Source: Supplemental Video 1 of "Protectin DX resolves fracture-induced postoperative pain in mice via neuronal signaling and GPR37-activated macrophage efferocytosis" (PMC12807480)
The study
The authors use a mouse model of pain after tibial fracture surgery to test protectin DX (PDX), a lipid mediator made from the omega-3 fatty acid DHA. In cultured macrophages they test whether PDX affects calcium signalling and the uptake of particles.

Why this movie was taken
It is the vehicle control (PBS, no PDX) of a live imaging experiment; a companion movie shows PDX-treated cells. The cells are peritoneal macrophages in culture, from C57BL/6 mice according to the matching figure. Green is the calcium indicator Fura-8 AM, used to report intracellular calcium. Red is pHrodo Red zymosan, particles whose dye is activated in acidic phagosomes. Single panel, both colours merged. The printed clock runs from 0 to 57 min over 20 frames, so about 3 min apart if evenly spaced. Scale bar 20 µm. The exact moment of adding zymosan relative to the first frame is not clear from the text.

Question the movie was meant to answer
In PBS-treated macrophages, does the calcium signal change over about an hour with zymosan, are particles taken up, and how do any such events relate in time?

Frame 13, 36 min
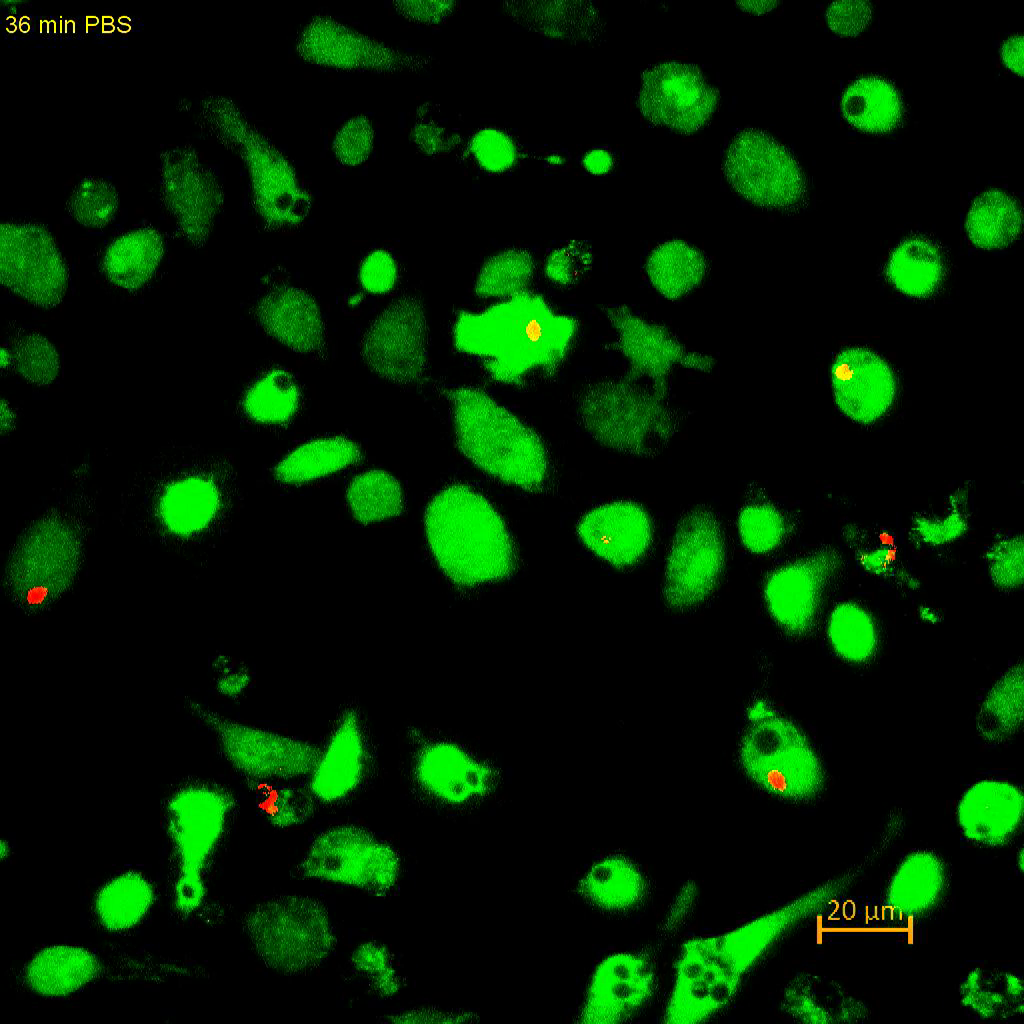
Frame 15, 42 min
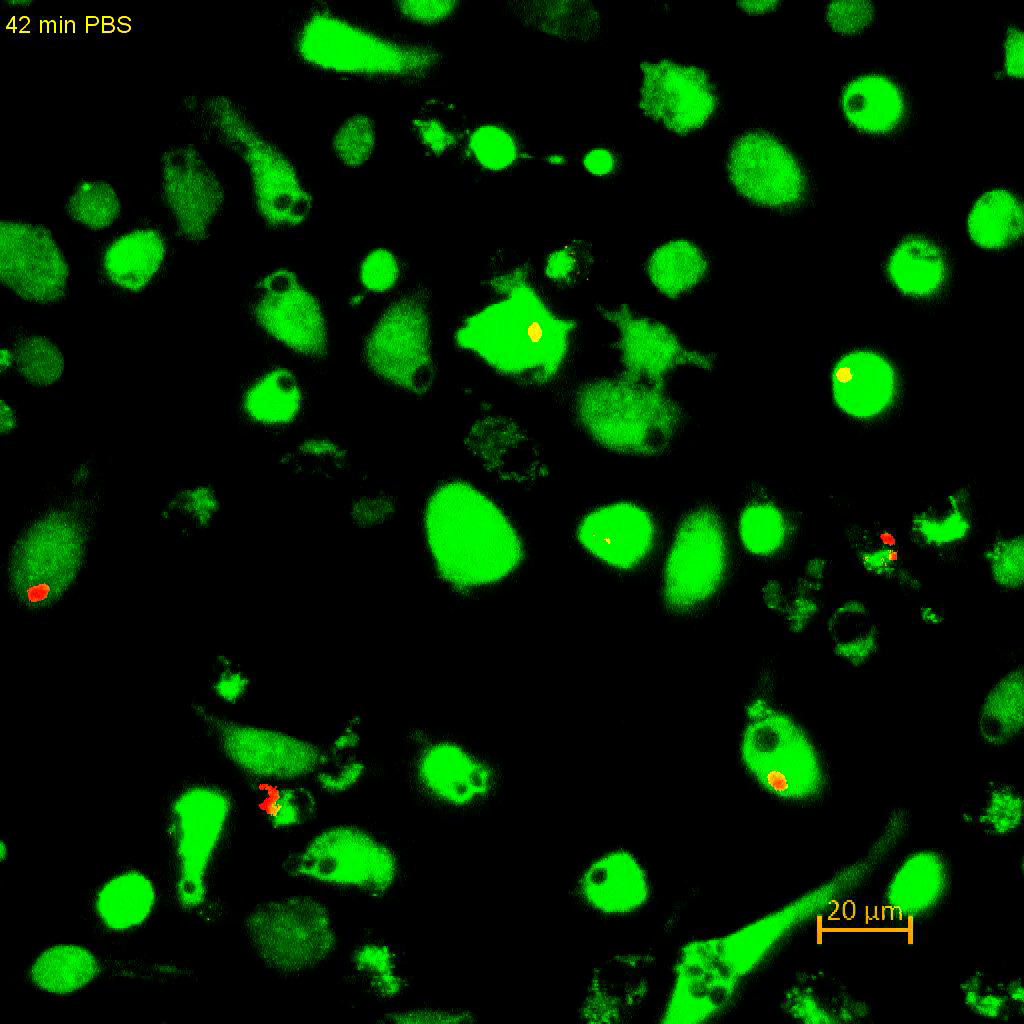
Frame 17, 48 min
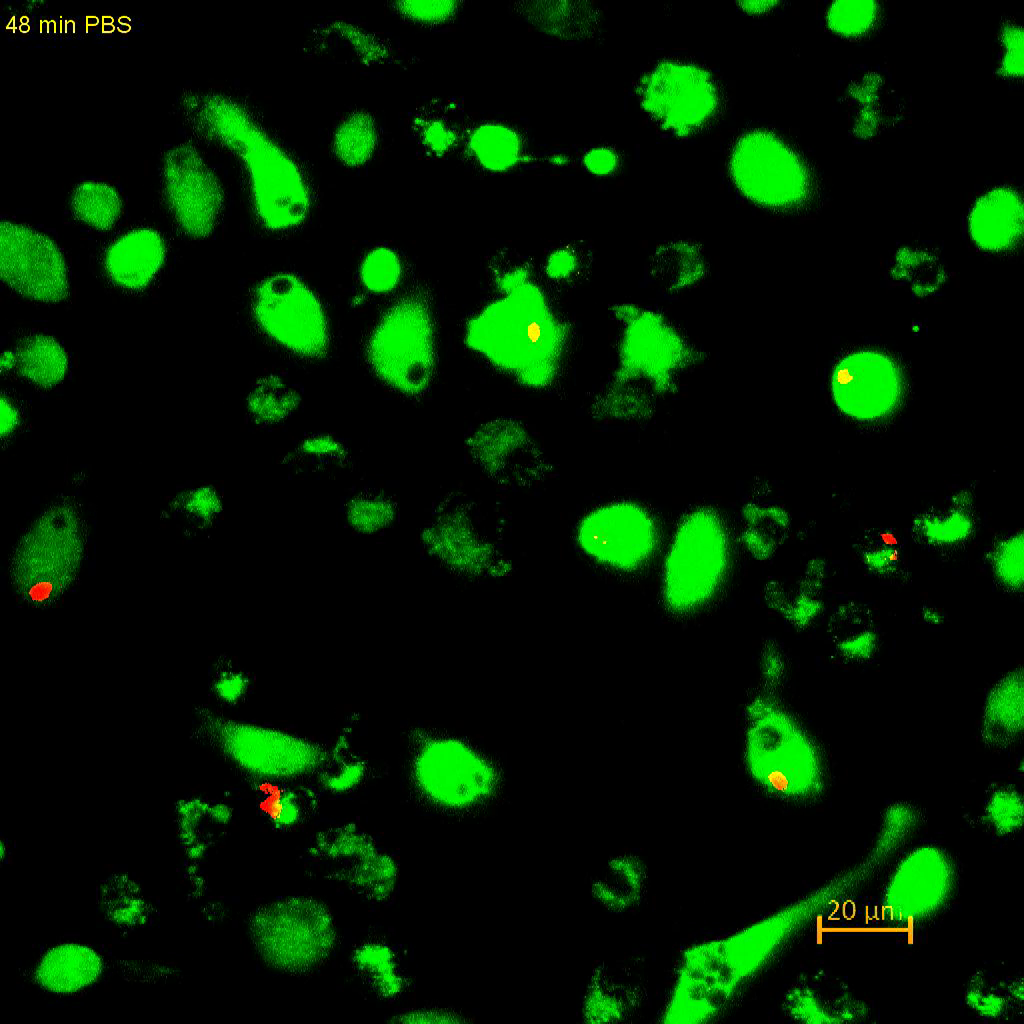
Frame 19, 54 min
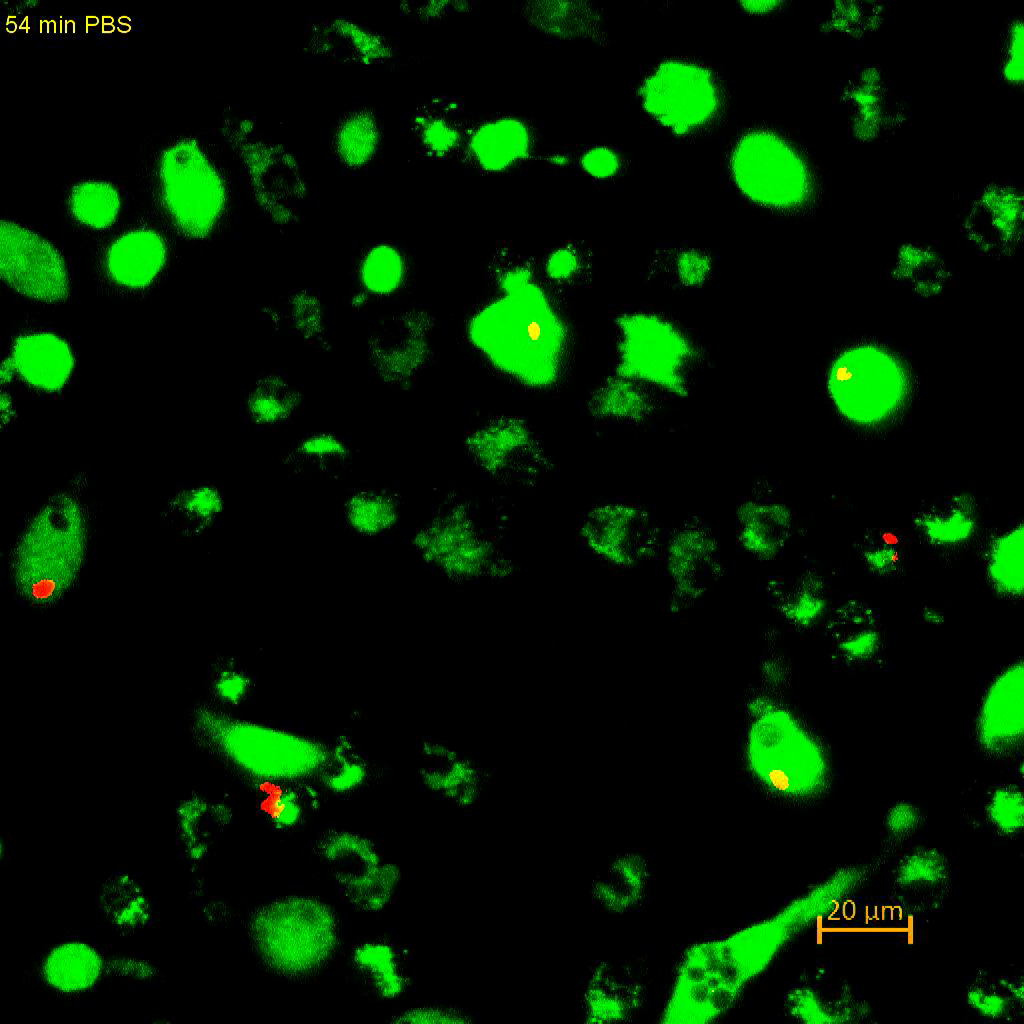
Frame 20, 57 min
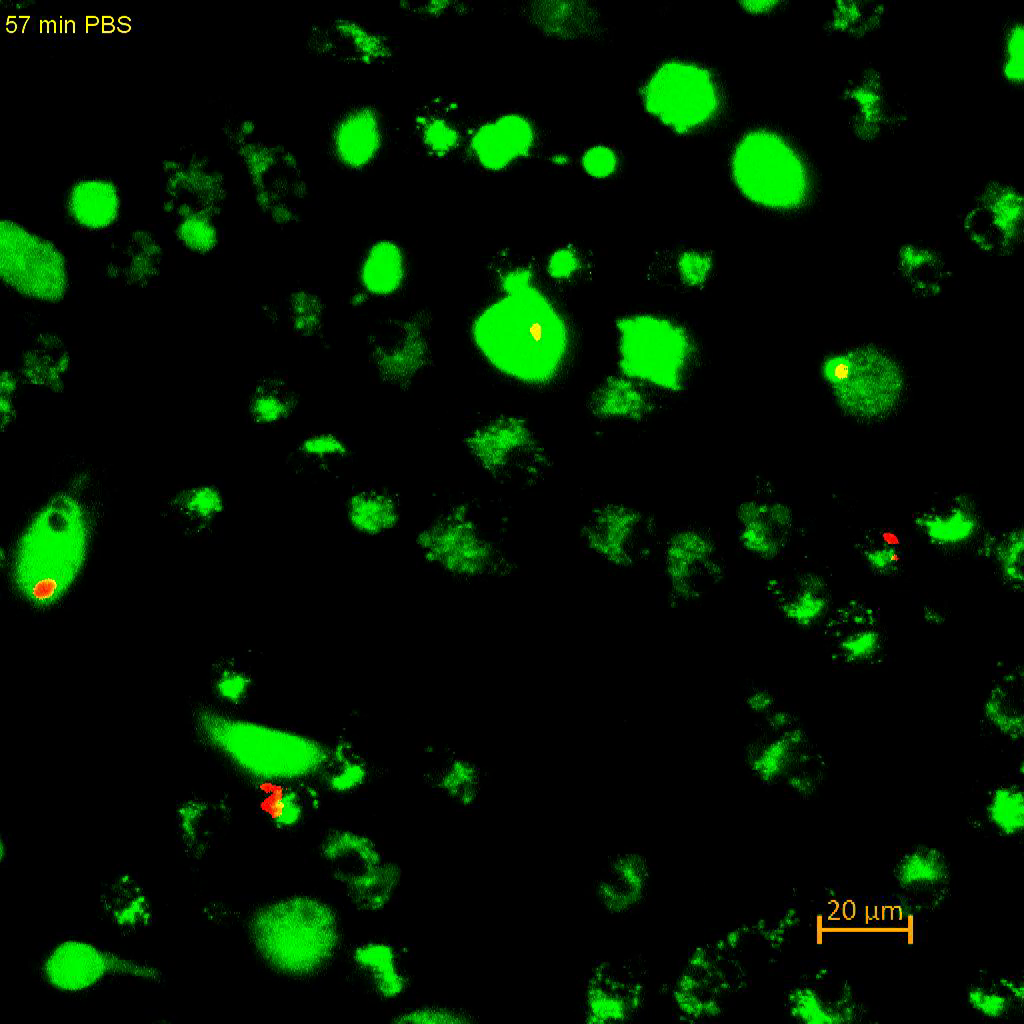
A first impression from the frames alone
A new dark compartment, a Fura-8 rise to saturation, then lysis without acidification in two neighbours. Seen: between about 39 and 42 min one dim cell closes a rim around a dark compartment and its neighbour gains one at its lower tip. Both then climb to near saturation by 48-51 min and are emptied by 54 min, with no pHrodo ever appearing in the compartments. Inference: this is the closest the movie comes to a time-locked sequence of apparent internalisation, then a sustained calcium rise, then membrane failure. A phagosome that never acidifies, or that leaks, could drive calcium entry and death. Calcium overload could equally cause vacuolation, and both could follow a field-wide drift.

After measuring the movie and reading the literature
Macrophages empty with or without dark pockets
Two macrophages each gain a particle-sized dark pocket, brighten to the display limit and lose their dye, but 18 of 26 cells with no visible pocket empty too (against 12 of 13 with one), so the movie does not show that the pocket drives the calcium rise or the emptying.

What cannot be tested comes first. The movie has no pH-insensitive particle label, no death dye, no uptake block and no unilluminated control, so the cause of the rise and of the emptying, and the contents of the compartments, remain untested.

The observed sequence is real in both named cells. Between 33 and 42 min macrophage A closes a thin rim around a dark disc and its neighbour B gains one at its lower tip. The discs are about 3 µm across, close to a zymosan particle. Both cells reach the display ceiling by 48-51 min and are empty at 54 min. The compartments stay at cytoplasmic red levels (maximum 33), while a particle in the next cell reached 255 within one frame. Only 9 min were available after enclosure, and red can be under-displayed in very bright cells, so this is not proof of failed acidification.

Is the compartment linked to the rise and the emptying? The first reader's refutation test, cells without compartments, was run. Of 26 compartment-free cells, 18 emptied, against 12 of 13 with a clear unlabelled compartment (p=0.23). Compartment cells emptied no earlier (median frame 17.5 against 15) and climbed to saturation no faster (5 against 4 frames). Delays from onset were 4 frames in A and B but 8-16 in ten others. A was brightening before its rim closed.

Some measurements point the other way. Hazard after onset was 1.5-fold higher (12/77 against 18/170 cell-frames, p=0.30), the largest step was slightly steeper (75 against 62), and B rose by 141 against 64-76 in two matched cells. Near neighbours emptied slightly closer in time than chance (p=0.04). With few cells, by-eye unblinded scoring and visibility that depends on brightness, a modest contribution is not excluded.

The committed reading, at about 70%, is that in these two cells the compartment is a passenger in a rise-and-empty course shared by 36 of 49 measured cells. The shared driver could be calcium, continuing dye loading, photodamage or particle dose. In the PDX movie cells also go bright then empty, though its field mean falls rather than rises, and the compartment sequence was not scored there.

Figure 7G-H of the paper shows the rise and drop, labelled as calcium influx; the passages read do not discuss emptying or compartments. Methods name Fluo8 while the figure names Fura-8. The nearest opened study, PMC6294780, already describes macrophages swelling before abrupt rupture. What remains new is a two-cell anecdote, not a mechanism.

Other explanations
1. A leaky or non-acidified phagosome drives calcium entry and lysis (about 10%). For: shortest delays in A and B, B's steep rise at first enclosed view, the non-significant trends above. Against: A rose before closure; 18 of 26 compartment-free cells emptied; maximum steps in free cells reach 151 (B 84); compartments in Y, n and s lasted 14-16 frames; M and N, with red particles, emptied (2 of 3 such cells).
2. Calcium overload or dying makes the vacuole (about 10%). For: A's rise came first. Against: many cells have compartments while dim, and most saturated cells have none.
Remaining about 10%: other. The following concern the common driver rather than the compartment.
3. Continuing indicator loading or display clipping contributes to the green rise. For: field mean 1.8 to 33.2 from nearly black. Against: uneven sudden steps per cell, and no such field rise in the PDX movie. Untested.
4. Photodamage. Plausible, untested; no unilluminated control.
5. Neighbour coupling. Pairs under 120 px empty slightly closer in time than shuffled (mean 1.9 against 2.6 frames, p=0.04; 22 pairs), but same-frame emptying is not significant (p=0.10). Weak, and it could be why A and B share a frame.
6. Splice, focus or global intensity artefact. Unlikely: other cells stay in place and bright at frame 19.

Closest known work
Nearest opened paper on the cell behaviour: PMC6294780 (passages). Single macrophages in pyroptosis, imaged every 3 min, swell and show organelle failure before sudden membrane rupture; calcium influx is mentioned. Differs: defined inflammasome triggers and a death dye, no zymosan.
PMC12807480 (source, opened): same rise then loss, read as calcium signal; no compartment analysis.
PMC5682879 (passages): permeabilisation, swelling and lysis as separable stages; different trigger and markers.
PMC8718804 (passages): blue-light phototoxicity in PC3 cells; bears only on rival 4.
PMC9184625 (abstract only): periphagosomal calcium and TRPM7 in phagosome acidification during efferocytosis; no lysis sequence.
PMC6199499 (abstract only): Candida hyphae disrupt and neutralise phagosomes; live fungus.
Left as new: only the anecdote of a pHrodo-negative, particle-sized compartment enclosed 12 min before emptying in two cells. No new mechanism is shown.

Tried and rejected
A hole-filling detector failed its positive control (missed A and B) and its compartment calls were discarded; only the emptying-time permutation from that call was kept. A ring-contrast detector found A and B but also scored texture and gaps between neighbours. Compartments and onsets were therefore called by eye, unblinded, and early onsets are uncertain because dark discs show only against bright cytoplasm. Cell i had not emptied by the last frame but had only 3 frames of follow-up, so it is censored, not a survivor. Green is clipped at 250-255, so late slope and peak are not calcium measurements. Half-maximum sizes leaked outside cells and were not used.

